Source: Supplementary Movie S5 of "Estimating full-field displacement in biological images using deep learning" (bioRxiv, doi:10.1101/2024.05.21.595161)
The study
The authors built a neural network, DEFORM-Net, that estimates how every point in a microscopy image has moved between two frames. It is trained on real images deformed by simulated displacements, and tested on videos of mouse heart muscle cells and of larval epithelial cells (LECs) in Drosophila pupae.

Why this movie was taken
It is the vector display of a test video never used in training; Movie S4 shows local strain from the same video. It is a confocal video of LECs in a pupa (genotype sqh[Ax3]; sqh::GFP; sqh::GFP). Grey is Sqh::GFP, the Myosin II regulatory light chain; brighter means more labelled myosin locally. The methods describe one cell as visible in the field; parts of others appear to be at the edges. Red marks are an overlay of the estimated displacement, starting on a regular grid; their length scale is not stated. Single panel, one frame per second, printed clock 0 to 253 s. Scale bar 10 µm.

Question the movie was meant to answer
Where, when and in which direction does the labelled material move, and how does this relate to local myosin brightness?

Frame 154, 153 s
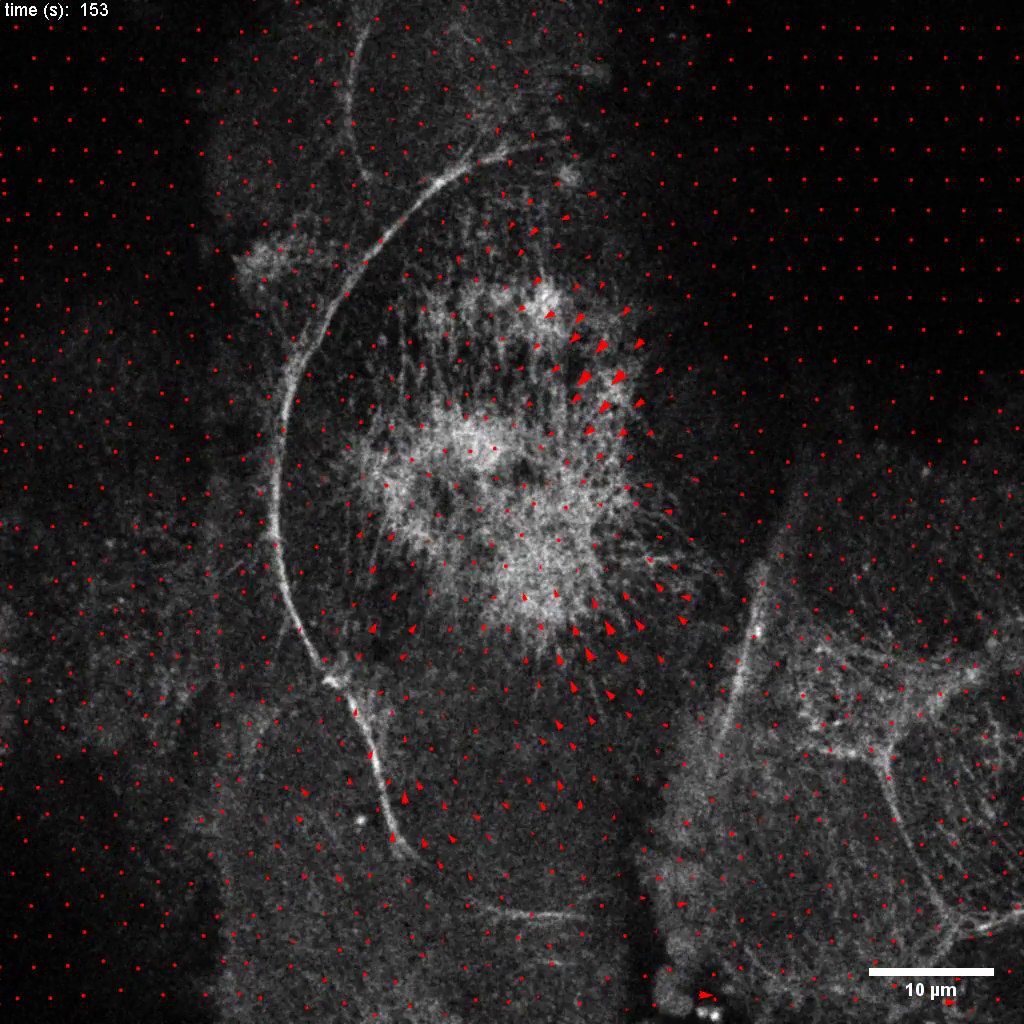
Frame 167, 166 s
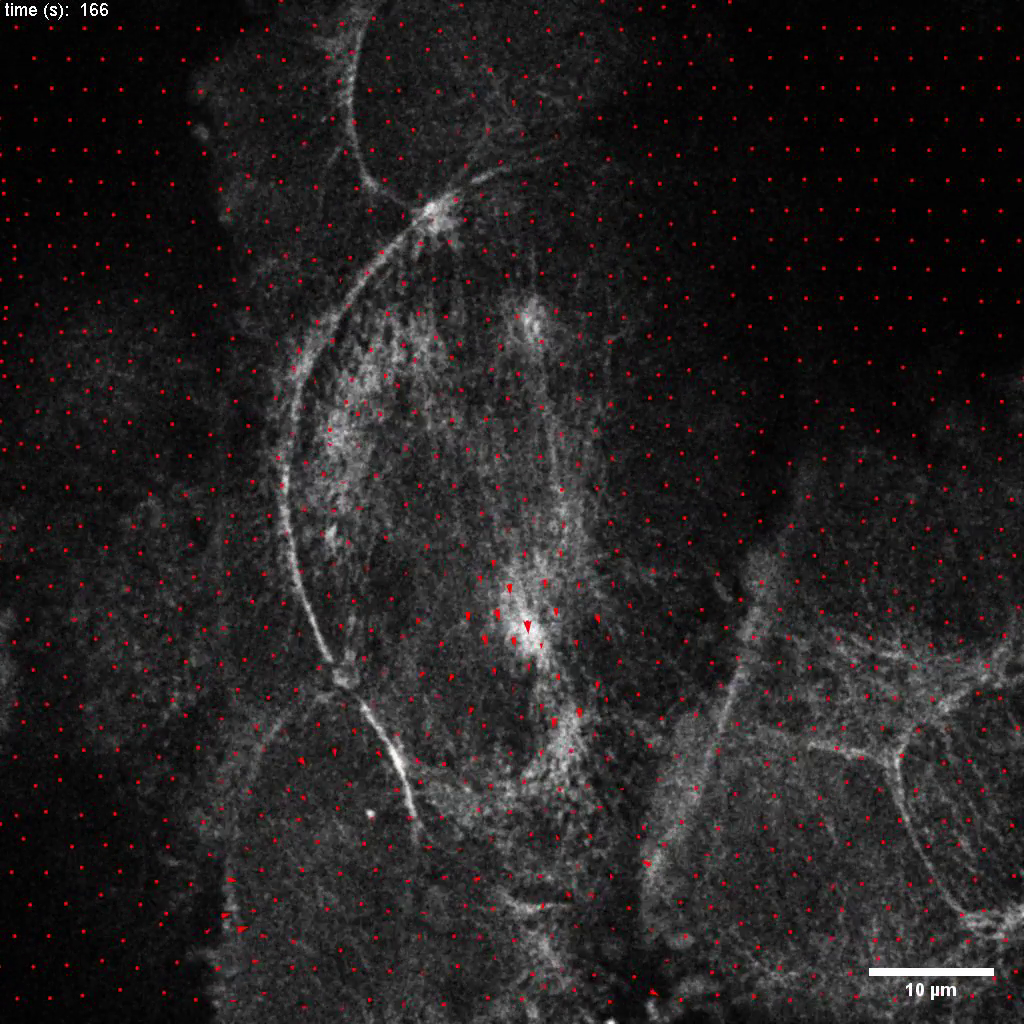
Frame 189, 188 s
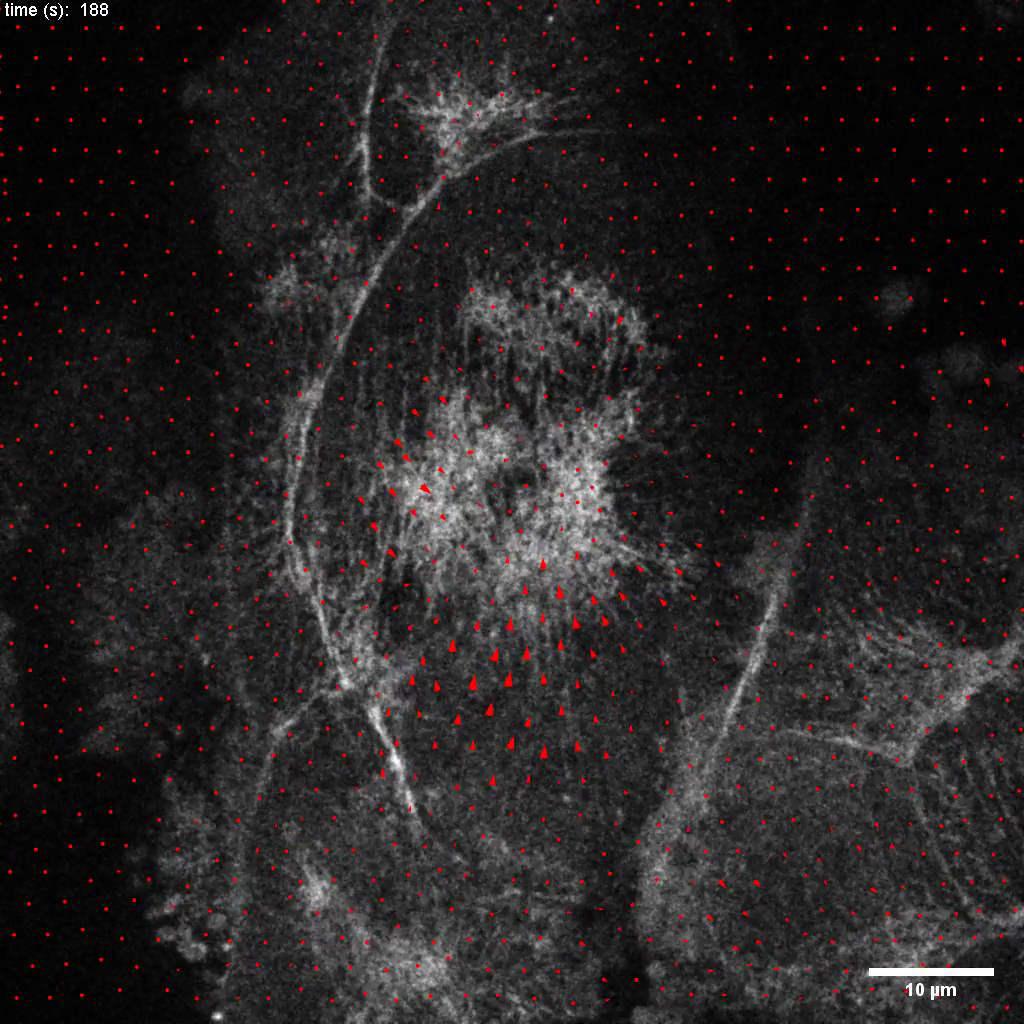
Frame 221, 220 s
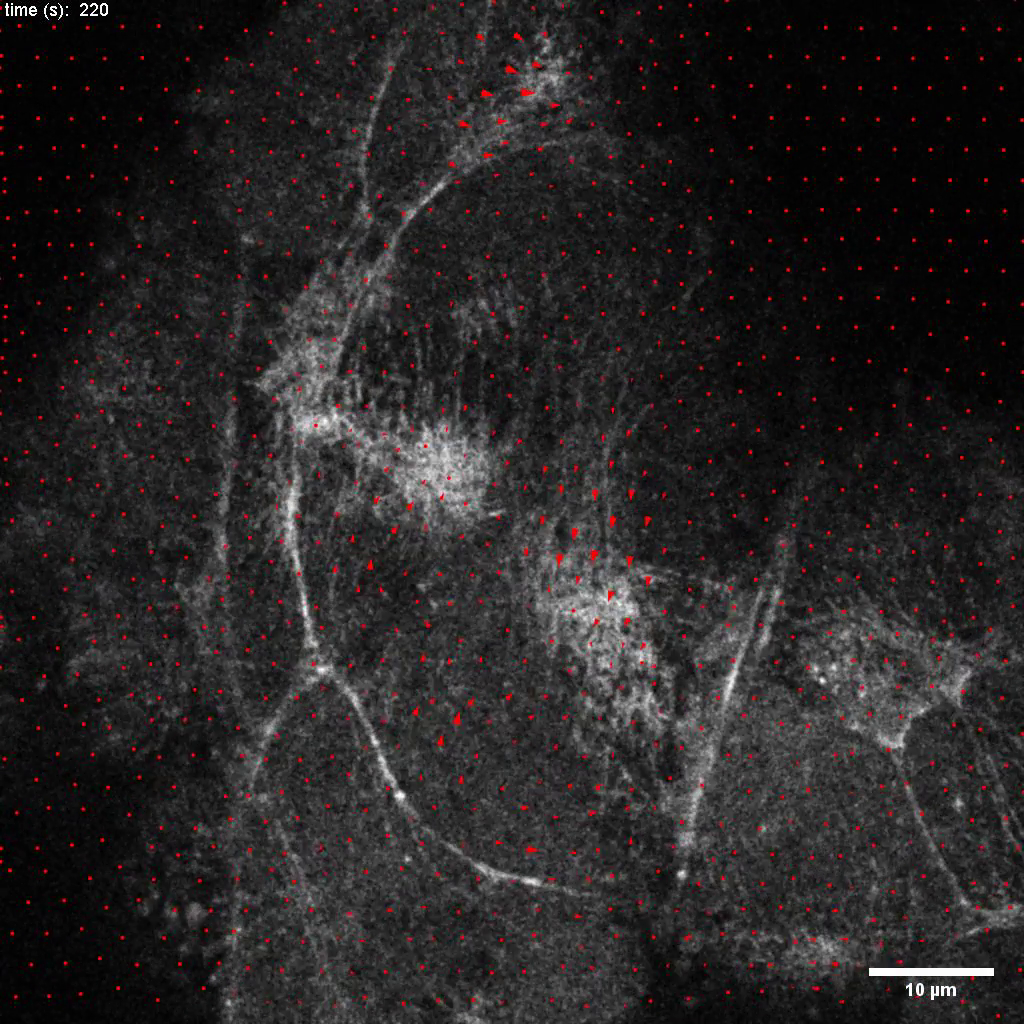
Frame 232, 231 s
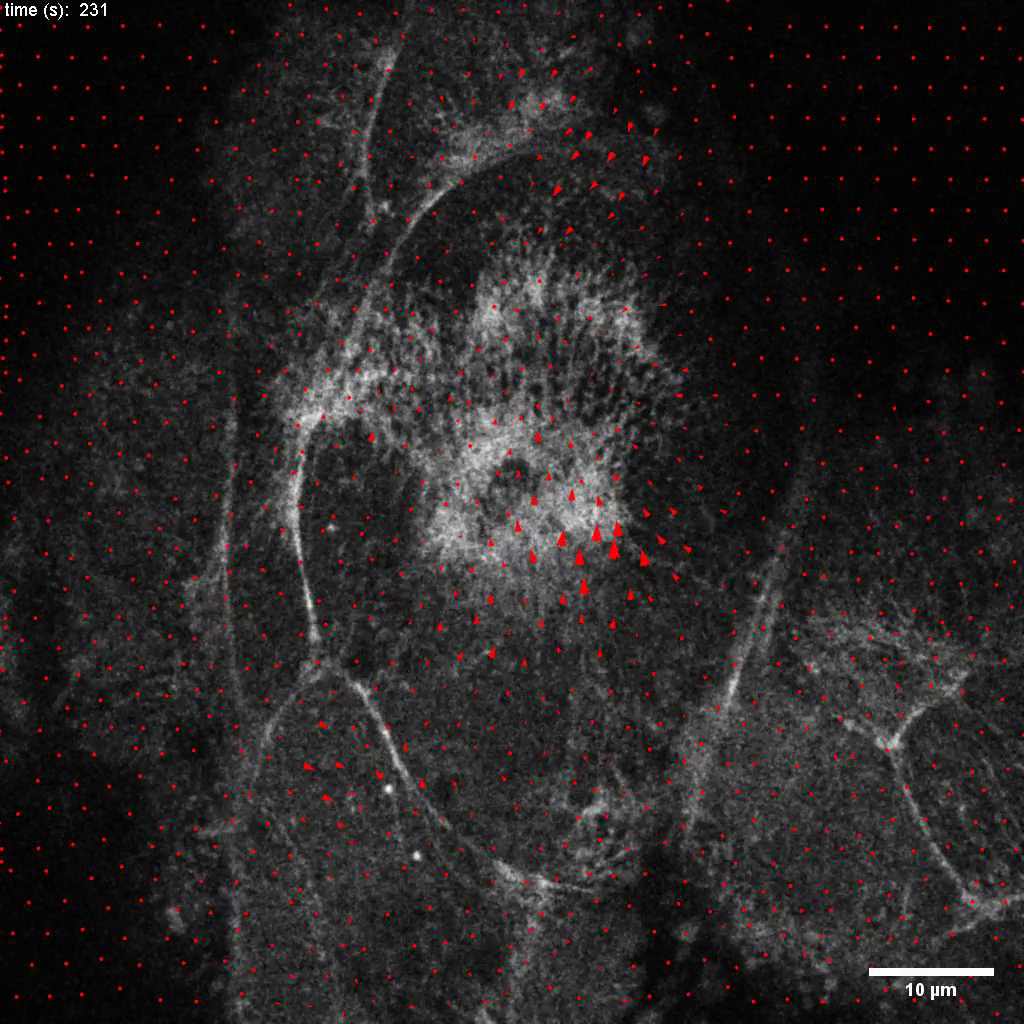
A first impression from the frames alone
The end of one pulse at the cable seems to seed the next, which spreads back inward. Seen: the fourth pulse ends as an elongated patch against the cable (173 s). By 180 s meshwork extends from it into the cell, and by 187-188 s a dense mass sits mid-cell while the cable margin is nearly empty. The advance is roughly 10 µm in about 14 s by eye. Few displacement vectors fall on the advancing meshwork; at 180 s they lie mostly in dim far-end cytoplasm. Inference: assembly travelled inward from the border with little transport, like an excitable activity front turning back at a boundary. Alternatively, independent foci filled in. Cortical Rho activity can behave as an excitable medium in other cells, but reflection from a junction would be notable.

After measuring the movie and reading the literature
A fading myosin patch spreads into next pulse
In one fly larval skin cell, myosin brightening spread back inward from a border patch left by the previous contraction in two of five between-pulse intervals, mostly by new local brightening and not by carried myosin, while a separate spot arose on the far side of the cell.

Limits first: this is one cell in one movie, with the inward spread in two of five between-pulse intervals. The causal tests (removing the patch, activating Rho beside it, a Rho sensor, more cells) cannot be run on these files. The other four movies cannot test a repeat: S4 is the same recording, the F-actin ones have 10 s frames, and S1 is heart cells.

Larval epithelial cells contract in pulses: medial myosin brightens, draws the network together and fades. The first reader saw one pulse end as a patch against the curved cable and the next seem to grow from it.

That sight is real. Perpendicular to the cable, the bright band approaches to about 2.5 µm by frame 173, stays several seconds, and is at 12.6 µm by frame 189. Meshwork extends from the patch's inner edge at frames 178-182 as the patch fades, at every threshold tried.

It is mostly not old myosin carried inward. In the patch-connected domain, material moved a median 0.7 µm and brightened about 4-fold, where its own compression gives 1.4-fold; in the second episode 1.15 µm, about 5-fold against 1.7. Shift controls recover known motion. Inward flow still contributes.

A travelling or reflected front is poorly supported. In the first episode onset rises with distance from the patch, frames 179 to 186, but weakly (rho 0.41), and not along a straight line; in the second it is not ordered. Rows above and below jump instead of sliding. A detached far-side focus appears as early as the extension, or earlier at low thresholds, and merges at frames 185-188; it holds 37% of the signal of the two domains. In the second episode (210-226) the border patch brightened while the far mass shrank, with no incoming band to reflect. After three other pulses the cable-side patches simply faded.

The source paper uses this video for strain only; Fig. 6c includes stills from the second episode without comment, Fig. 4b shows tracks on it, and Figs 3 and 5 are other recordings. The parent study already reports that 91% of contractions in these cells start in the network periphery, coalesce centrally and dissipate outward, by recruitment plus advection. The finding fits that rule. What remains is a measured case where the site of one pulse's end is contiguous with a start site of the next. Whether the patch causes the next pulse is untested.

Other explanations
(1) Independent foci, with the contact to the patch coincidental: for, 3 of 5 patches fade without issue, detached far focus, weak order of onsets, and a parent study reporting peripheral starts in 91% of contractions; against, left domain stays connected to the patch at all thresholds. 0.35 (overlaps the mixed account).

(2) Reflection of an excitable front at the junction: for, V-shaped kymograph in A; against, 1 of 5 intervals at best, patch sits at the cable about 6 s, no steady front, and in B the near-border patch grew while the far mass shrank with no incoming band seen. 0.05.

(3) Same myosin carried inward: against, 0.7-1.2 µm median movement, compression 1.4-1.7-fold versus 4- to 5-fold seen. Flow contributes. 0.05 as main cause.

(4) Focus change, drift or display scaling: against, coherent filament tracking, cable persists, uniform frame differences. A change of depth in a single plane cannot be fully excluded. 0.05.

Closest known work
Nearest: PMC7132776 (opened, keyword passages), the source of the paper's LEC data. Same cells and marker: in 91% of 65 contractions (10 LECs, nine pupae) foci begin in the periphery of the apicomedial network, coalesce centrally and dissipate to the periphery; it suggests foci start over a large peripheral area and not from a small expanding region, by recruitment plus advection. Left as new: a time-resolved case where the end site of one pulse is contiguous with a start site of the next, with spread compared with measured transport. A keyword search for successive, seeded or initiating foci returned nothing on that link.

PMC5783953 (opened, passages): actomyosin-dense regions nucleate, coalesce and travel as fronts in germband cells and theory; no reflection in passages seen.
PMC9000090 (opened, passages): RhoA excitability plus contractile flow; waves and merging foci; periodic boundaries.
PMC10659369 (opened, passages): excitable actomyosin waves in nurse cells and embryos that annihilate on collision; no reflection in passages seen.
PMC5865161 (not opened, abstract only): ROCK flow from junctional Rho1 to medial network in follicle cells.

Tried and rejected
Steady front: no distance-onset order on a straight line in A; over the whole left domain a weak order in A (rho 0.41) but none that is monotonic in B. My first report pooled left and right domains in the brightening ratio and said foci supplied 'about half' of the mass; a rerun by domain gives 63%/37% in A. First PIV run crashed on an argument error and was replaced by normalised correlation with shift controls. The cable tracker errs in bright-patch frames, so it was median-filtered over 31 frames. The overlay was not used for motion because its length scale is unstated. F-actin movies: 10 s interval too coarse.

